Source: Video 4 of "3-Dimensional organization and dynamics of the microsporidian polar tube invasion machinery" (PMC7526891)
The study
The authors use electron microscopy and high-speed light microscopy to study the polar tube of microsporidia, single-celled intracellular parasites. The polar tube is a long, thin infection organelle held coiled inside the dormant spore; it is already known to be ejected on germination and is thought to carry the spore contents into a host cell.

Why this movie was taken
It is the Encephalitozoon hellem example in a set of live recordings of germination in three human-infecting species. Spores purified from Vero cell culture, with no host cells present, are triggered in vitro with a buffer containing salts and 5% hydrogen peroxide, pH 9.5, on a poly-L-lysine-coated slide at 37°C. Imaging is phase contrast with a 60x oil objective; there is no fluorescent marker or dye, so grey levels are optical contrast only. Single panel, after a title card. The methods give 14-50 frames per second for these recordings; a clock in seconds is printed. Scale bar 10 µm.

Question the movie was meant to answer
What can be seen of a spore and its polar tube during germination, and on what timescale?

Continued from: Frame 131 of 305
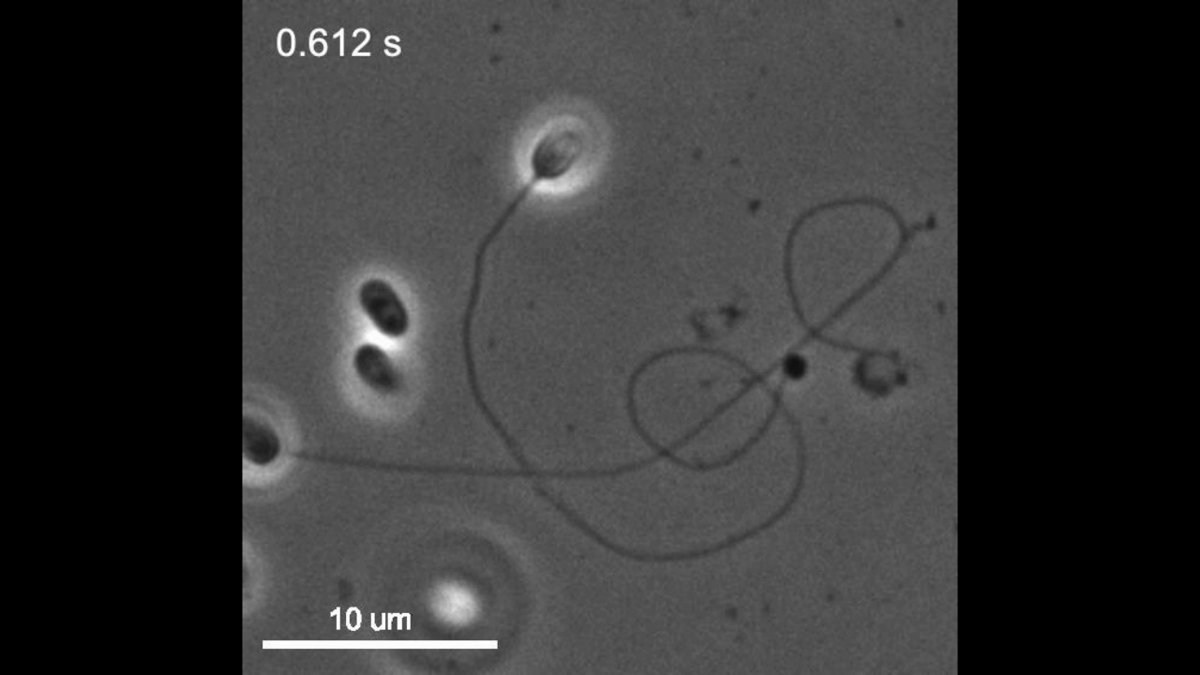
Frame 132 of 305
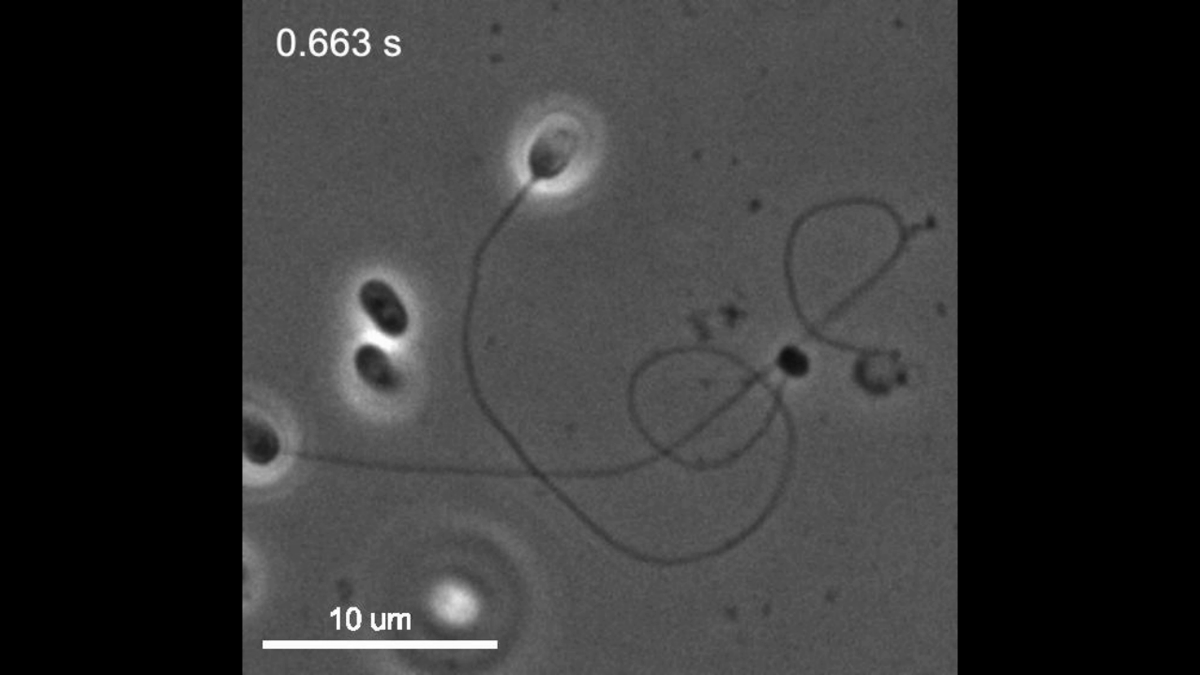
The polar tube is still delivering cargo quickly. Within 51 ms the body at its tip grows from about 1.0 µm across to an oval roughly 1.4 by 1.1 µm, so its volume approximately doubles to about 1 µm³. That is still less than half the outer volume of a neighbouring spore. Continued growth at the same tip makes emerging sporoplasm the best reading. The oval form suggests a soft mass still being filled, not yet rounded up by its surface.

The spore hardly changes while this happens: its exit end stays dark and its rear slightly paler, as before the first cargo appeared. Its optical darkening is therefore no gauge of delivery at the tip. Material reaching the tip now may already have been in the tube, or may leave the spore without altering its contrast.

The tip barely moves, so extension remains finished. The arc's far side draws inward by about half a micrometre and the lower part bows slightly outward, and the whole visible path is about 1 µm shorter. The tube is therefore probably contracting while cargo is still coming out, although some of the lost length could lie out of the focal plane.

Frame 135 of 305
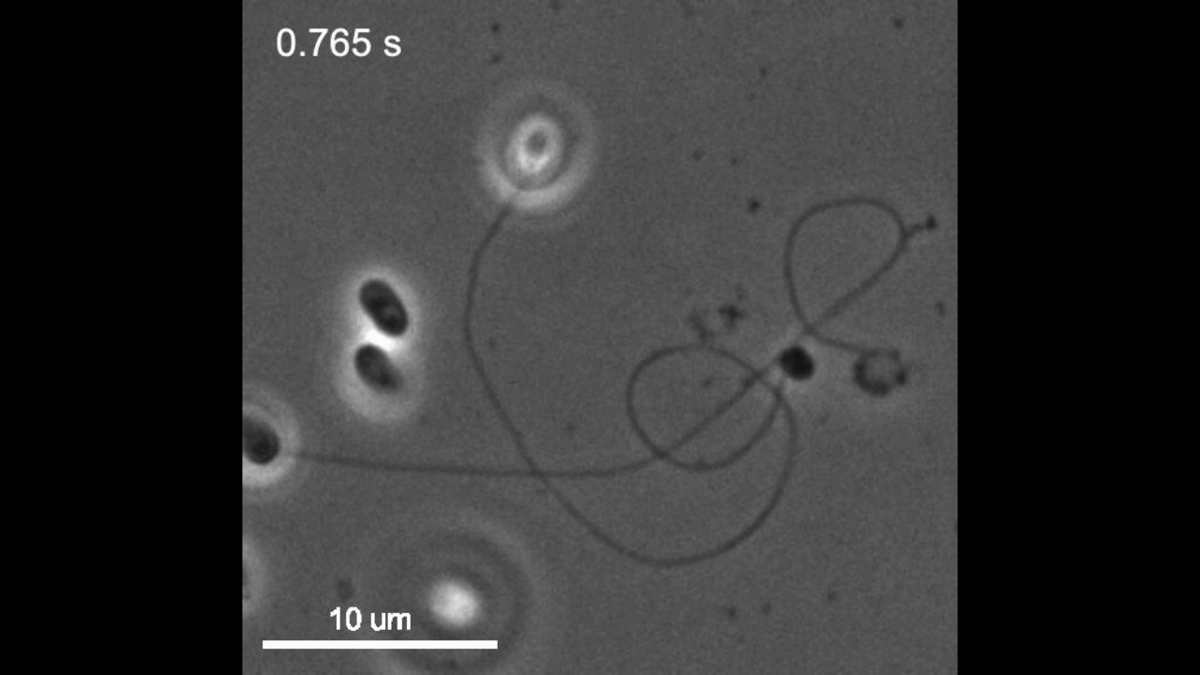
Delivery is slowing, and the firing spore has abruptly changed its attitude. The presumed sporoplasm at the tip grows only slightly, to about 1.4-1.5 by 1.1-1.2 µm by 0.765 s, after doubling in volume in the preceding 51 ms. Most of the readily delivered cargo may therefore be out, or the remaining pressure may be nearly spent.

The spore holds its dark exit end and paler rear through 0.714 s, then becomes bright rings around a small grey centre and shifts by just under 1 µm. The neighbouring pair stays sharp, so the whole field has not lost focus; the spore has probably tipped or lifted, perhaps recoiling as material leaves. Its interior had already turned dark during extension, so these new rings do not mark emptying.

The tube near the spore relaxes from a distinct kink into a smooth arc and looks thinner and paler. Passage of the last bulky cargo could explain this, though lifting of the tube's base would also pull it out of focus. The tube's visible path shortens by only about half a micrometre over these two steps, less than during the fast delivery just before.

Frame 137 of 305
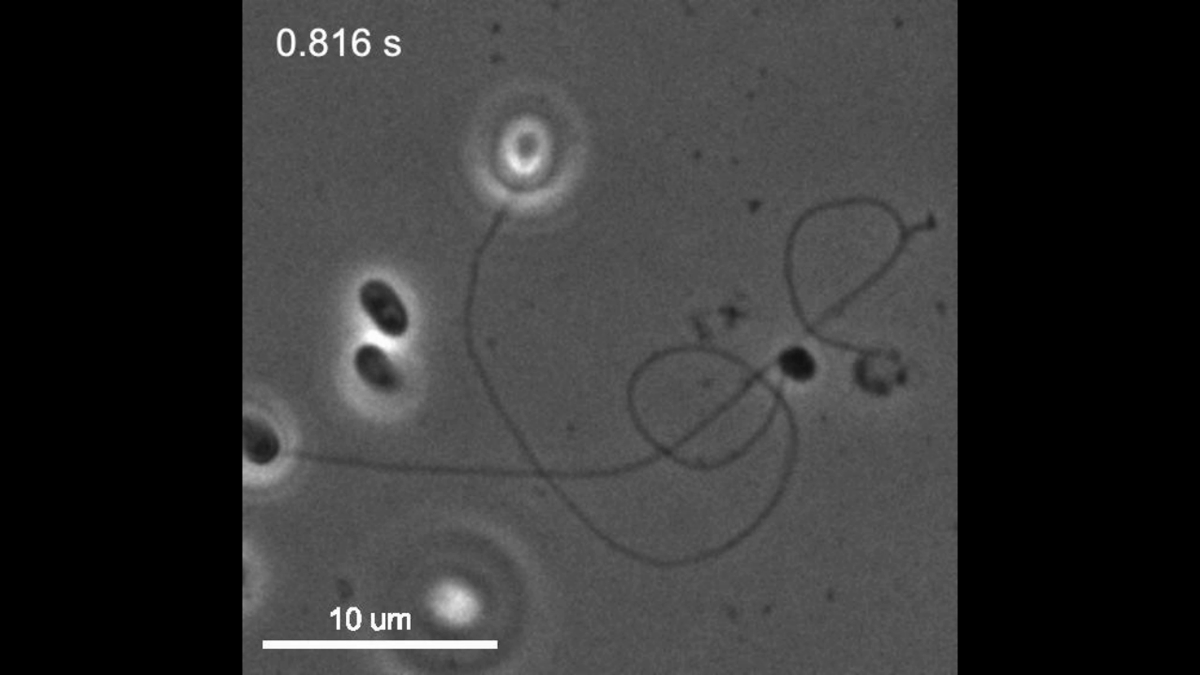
Delivery is now slow but has not stopped. The presumed sporoplasm at the tip grows from about 1.25 to 1.3 µm in mean diameter, roughly 15-20% in volume, after doubling in one earlier 51 ms step. Most cargo that exits quickly is probably already out, and a slower flow, or uptake of water by the released body, continues.

The fired spore keeps its ringed appearance, so that change was lasting, but it shifts another third of a micrometre or so while still tethered to its tube. It is probably loosely attached and rocking, by residual recoil or Brownian motion, and the rings most likely report its tilt or height.

The tube beside the spore has a distinct bend again, which weakens my suggestion that its smoothing marked the last bulky cargo passing. The bend more likely follows movement of the spore at the tube's base. The farther arc and tip barely move, and the neighbouring pair remains unchanged.

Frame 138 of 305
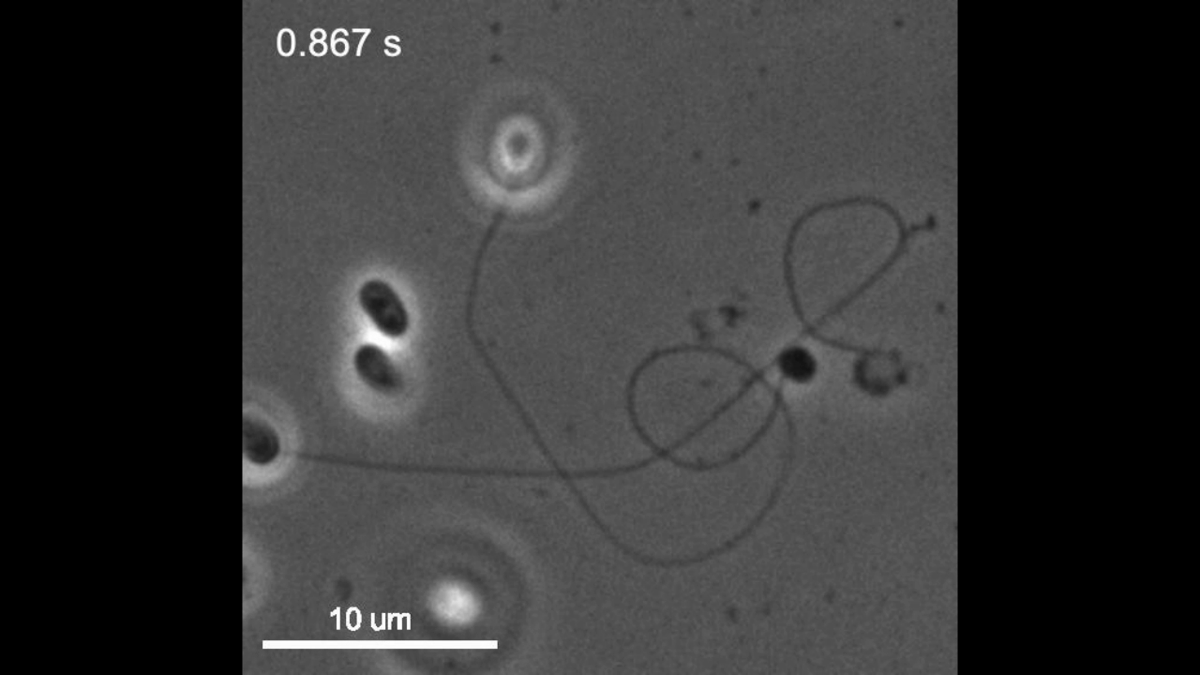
The polar tube is reshaping and probably shortening while the presumed sporoplasm still grows very slowly, to about 1.35 µm in mean diameter, with its tip nearly fixed. The stretch running from the bend near the spore toward the bottom of the arc swings inward by up to about 1 µm and straightens, while the terminal loop holds still. The tube therefore remains flexible and free to move along much of its length, with the far end probably held by surface contact.

The visible path is shorter by about 0.6 µm, but movement out of the focal plane could produce part of this. The lower part of the arc also thins and pales while the loop stays dark. Local emptying of the tube could explain that: in Vairimorpha necatrix, tubes without cargo are narrower than filled ones (PMC10931468). Lifting could also do it, so it does not establish where cargo remains.

The tethered spore shifts slightly again and its rings dim, consistent with continued rocking or rising, and perhaps tugging on its tube. The neighbouring pair is unchanged.

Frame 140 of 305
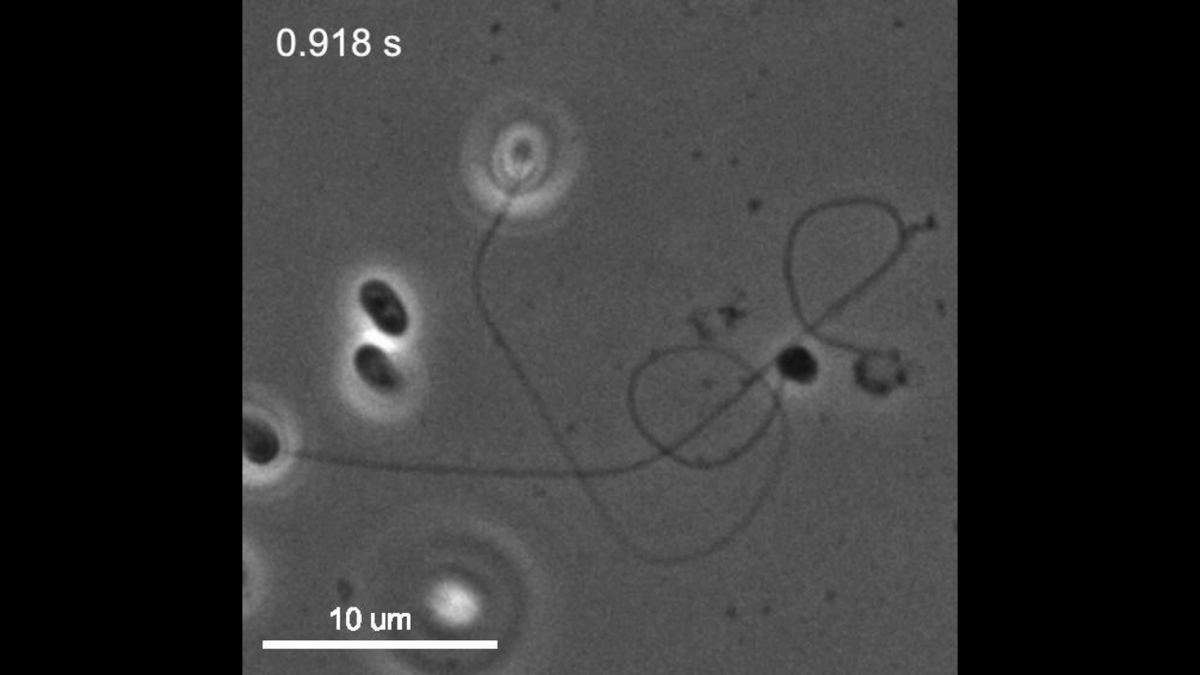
The polar tube is clearly shortening in this view, and clearing along its length. Its near limb swings inward by up to about 0.8 µm and its far arc by about 0.3 µm, and the visible path loses about 1.4 µm in one 51 ms step, the largest single loss so far. The tethered spore shifts roughly 0.4 µm toward the tube's base, while the tip holds still. Slack drawn in from both sides with the spore following strengthens the case for contraction, although the tube rising out of the focal plane could account for part of the loss. Shortening after cargo emergence is also reported in Vairimorpha necatrix (PMC10931468).

The body at the tip enlarges as well, from about 1.35 to 1.45 µm in mean diameter, roughly 20% in volume. A contracting tube could be squeezing out remaining cargo, or the released body may be taking up water.

The terminal loop, dark until now, pales along its upper part while the older tube crossing it keeps its contrast. That makes thinning or emptying of the tube more plausible than defocus of the whole area. Small dark thickenings appear on the near limb and the loop; they might be leftover cargo, but one frame cannot show this. The neighbouring pair remains unchanged.

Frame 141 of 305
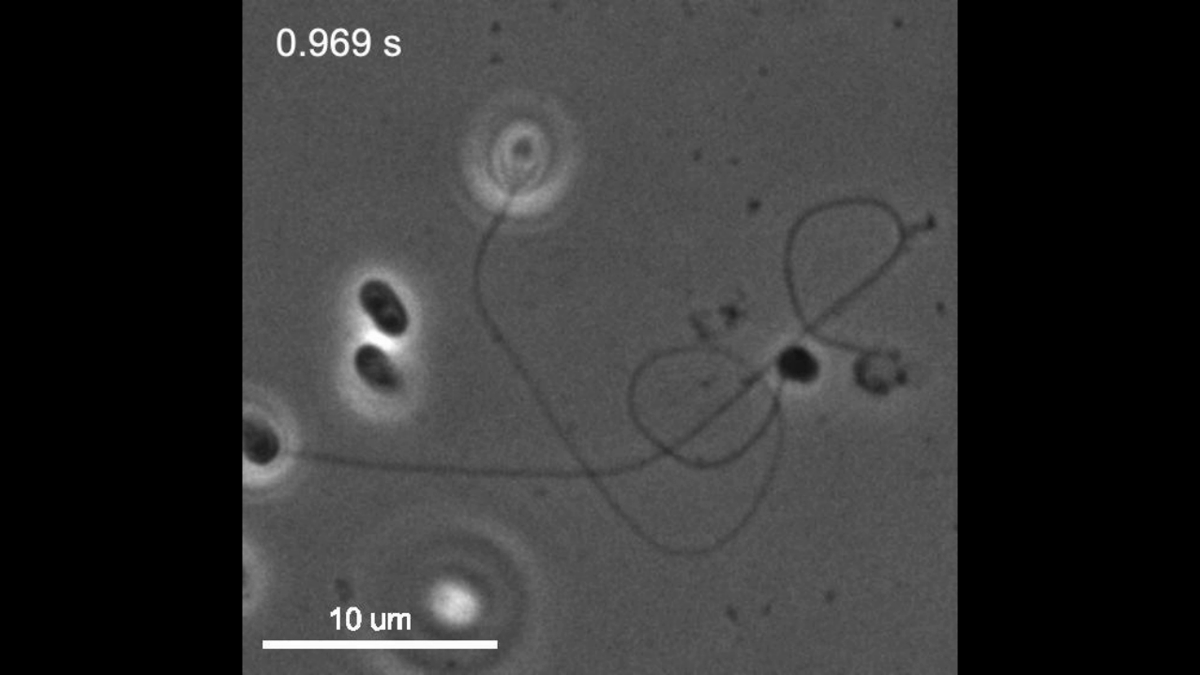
The polar tube is probably still shortening, with no further visible delivery. Its broad arc draws in from both sides and its lowest part rises by about 0.4 µm. Meanwhile the spore, the curve beside it, the terminal loop and the tip hold nearly still. With both ends of the arc nearly fixed, the lost slack has no obvious place to go in this view, so the visible path falls by perhaps 1 µm. That favours elastic recoil of the tube wall as internal pressure falls, although bending out of the focal plane could still hide some length.

The thickening on the near limb stays put and no larger, so it is more likely a local feature of the tube, or stalled material, than cargo in transit. The upper loop remains pale while its lower side stays darker, so any clearing is uneven. The presumed sporoplasm stays about 1.5 µm across, and the neighbouring pair is unchanged.

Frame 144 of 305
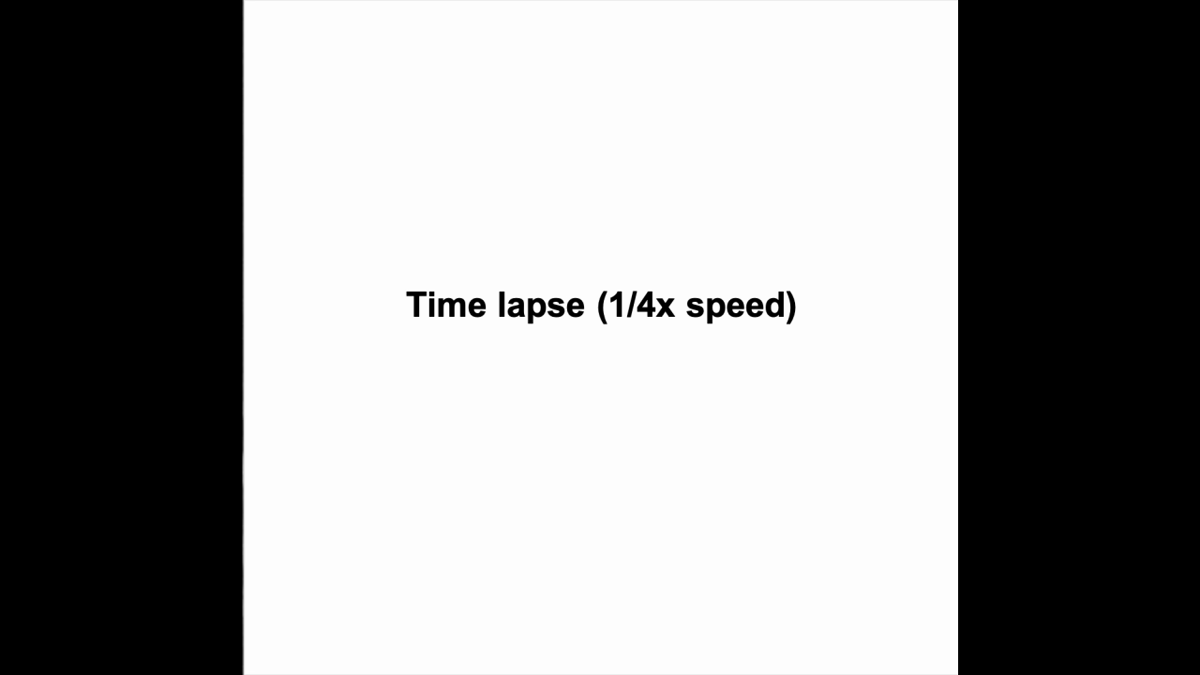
The spores are out of view behind a card announcing quarter-speed playback, so this interval shows no new biology. If the same spore is replayed, its firing will not count as a second, independent germination. Slower playback also cannot by itself resolve steps within the roughly 51 ms sampling interval, such as wall rupture or the first burst of tube.

The real-time recording, which last showed the spore at 0.969 s, supports a sequence of overlapping phases. The polar tube extends over about 0.4-0.46 s, and the spore loses its refractility during that time. The presumed sporoplasm then accumulates at the tip, fast for about 0.15 s and more slowly for at least another 0.2 s. Meanwhile the tube's visible path shortens by about 6 µm, beginning as cargo comes out. That order fits a tube that must finish everting before it can discharge its contents. The replay can best test whether tip arrest precedes cargo exit, and whether shortening and paling follow it.

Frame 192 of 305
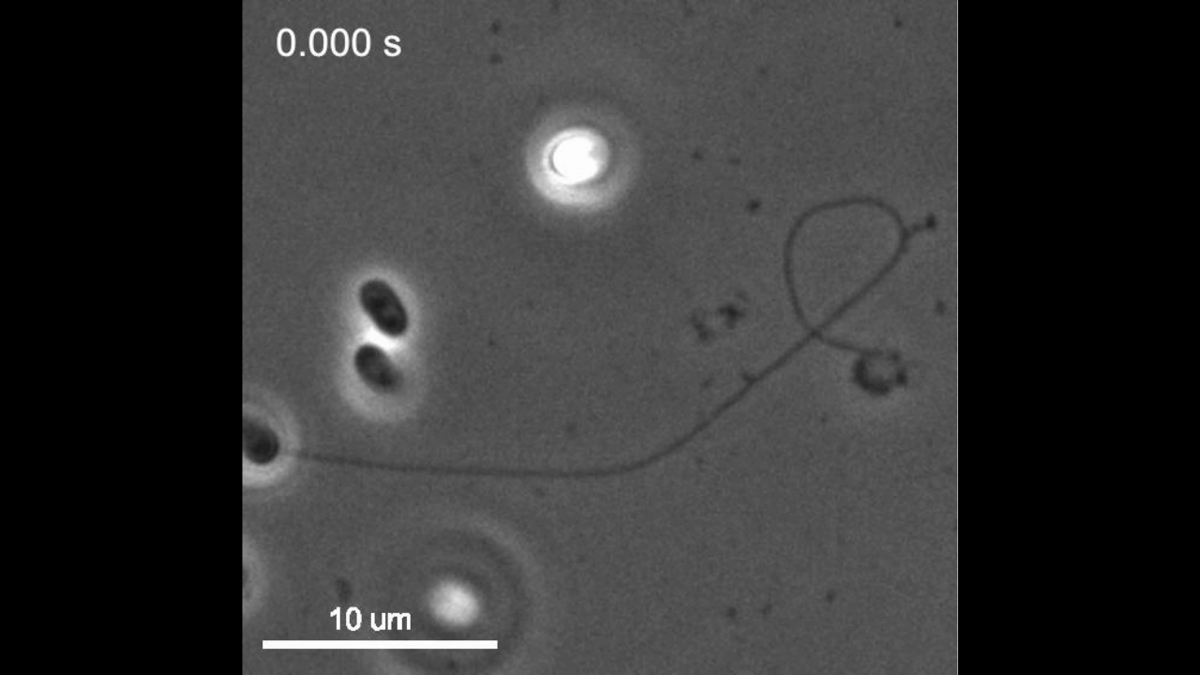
The same E. hellem spores are back at 0.000 s with the same older tube, so the replay shows one germination again and not an independent repeat. The spore that will fire has not yet released any polar tube. Its one distinguishing mark is that its interior is brightly refractile, as expected of a dense, dormant spore, but nothing shows that it is about to fire.

The older tube offers a possible view of the later state. Its terminal body is a ring about 1.8 µm across with small granules attached, about 2.3 µm in all, and has an uneven dark rim and paler centre. The newly delivered body was smooth and dark throughout, about 1.5 µm across and still growing slowly. If both are sporoplasm, the older one has mainly lost density and probably begun to break down in this buffer without a host cell; different starting contents or attached debris could also explain it.

The spore at the base of that older tube is dark, much like the tube-less pair and like the replayed spore's interior at the end of its extension. Darkness therefore goes with having fired, so the pair is probably spent as well, although its firing was not seen.

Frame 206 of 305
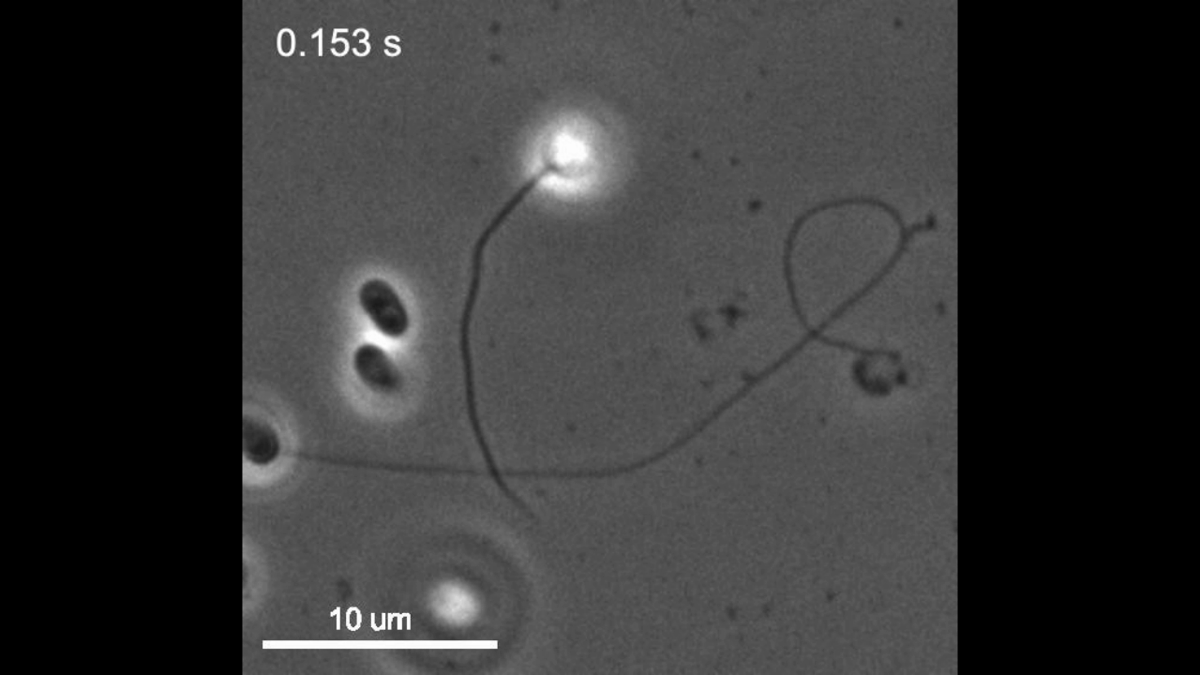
The replayed spore discharges its polar tube in one abrupt step, confirming that dormant and firing states are separated by less than one sampling interval. It is unchanged through 0.102 s, and by 0.153 s about 17 µm of tube is out, as in the real-time sequence. This is the same firing, so the slower playback adds no time resolution. Rupture of the apical wall and the first burst of tube both remain hidden in the 51 ms gap.

The laid-down tube is sharp along its length, with only its last 2 µm or so faint. Motion is therefore probably concentrated at the tip, as expected for eversion, although a dipping tip could also look faint.

The spore's bright core shrinks and shifts by about a third of a micrometre. A tube only about 0.1 µm wide would occupy little of the spore's volume at this length, so loss of tube alone is unlikely to explain the drop. Water entering through the stressed wall, diluting the contents as pressure drives firing, is probably the larger cause, with some recoil or tilting. The older tube is not displaced where the new one crosses it, probably because it is stuck down or lies at another height.

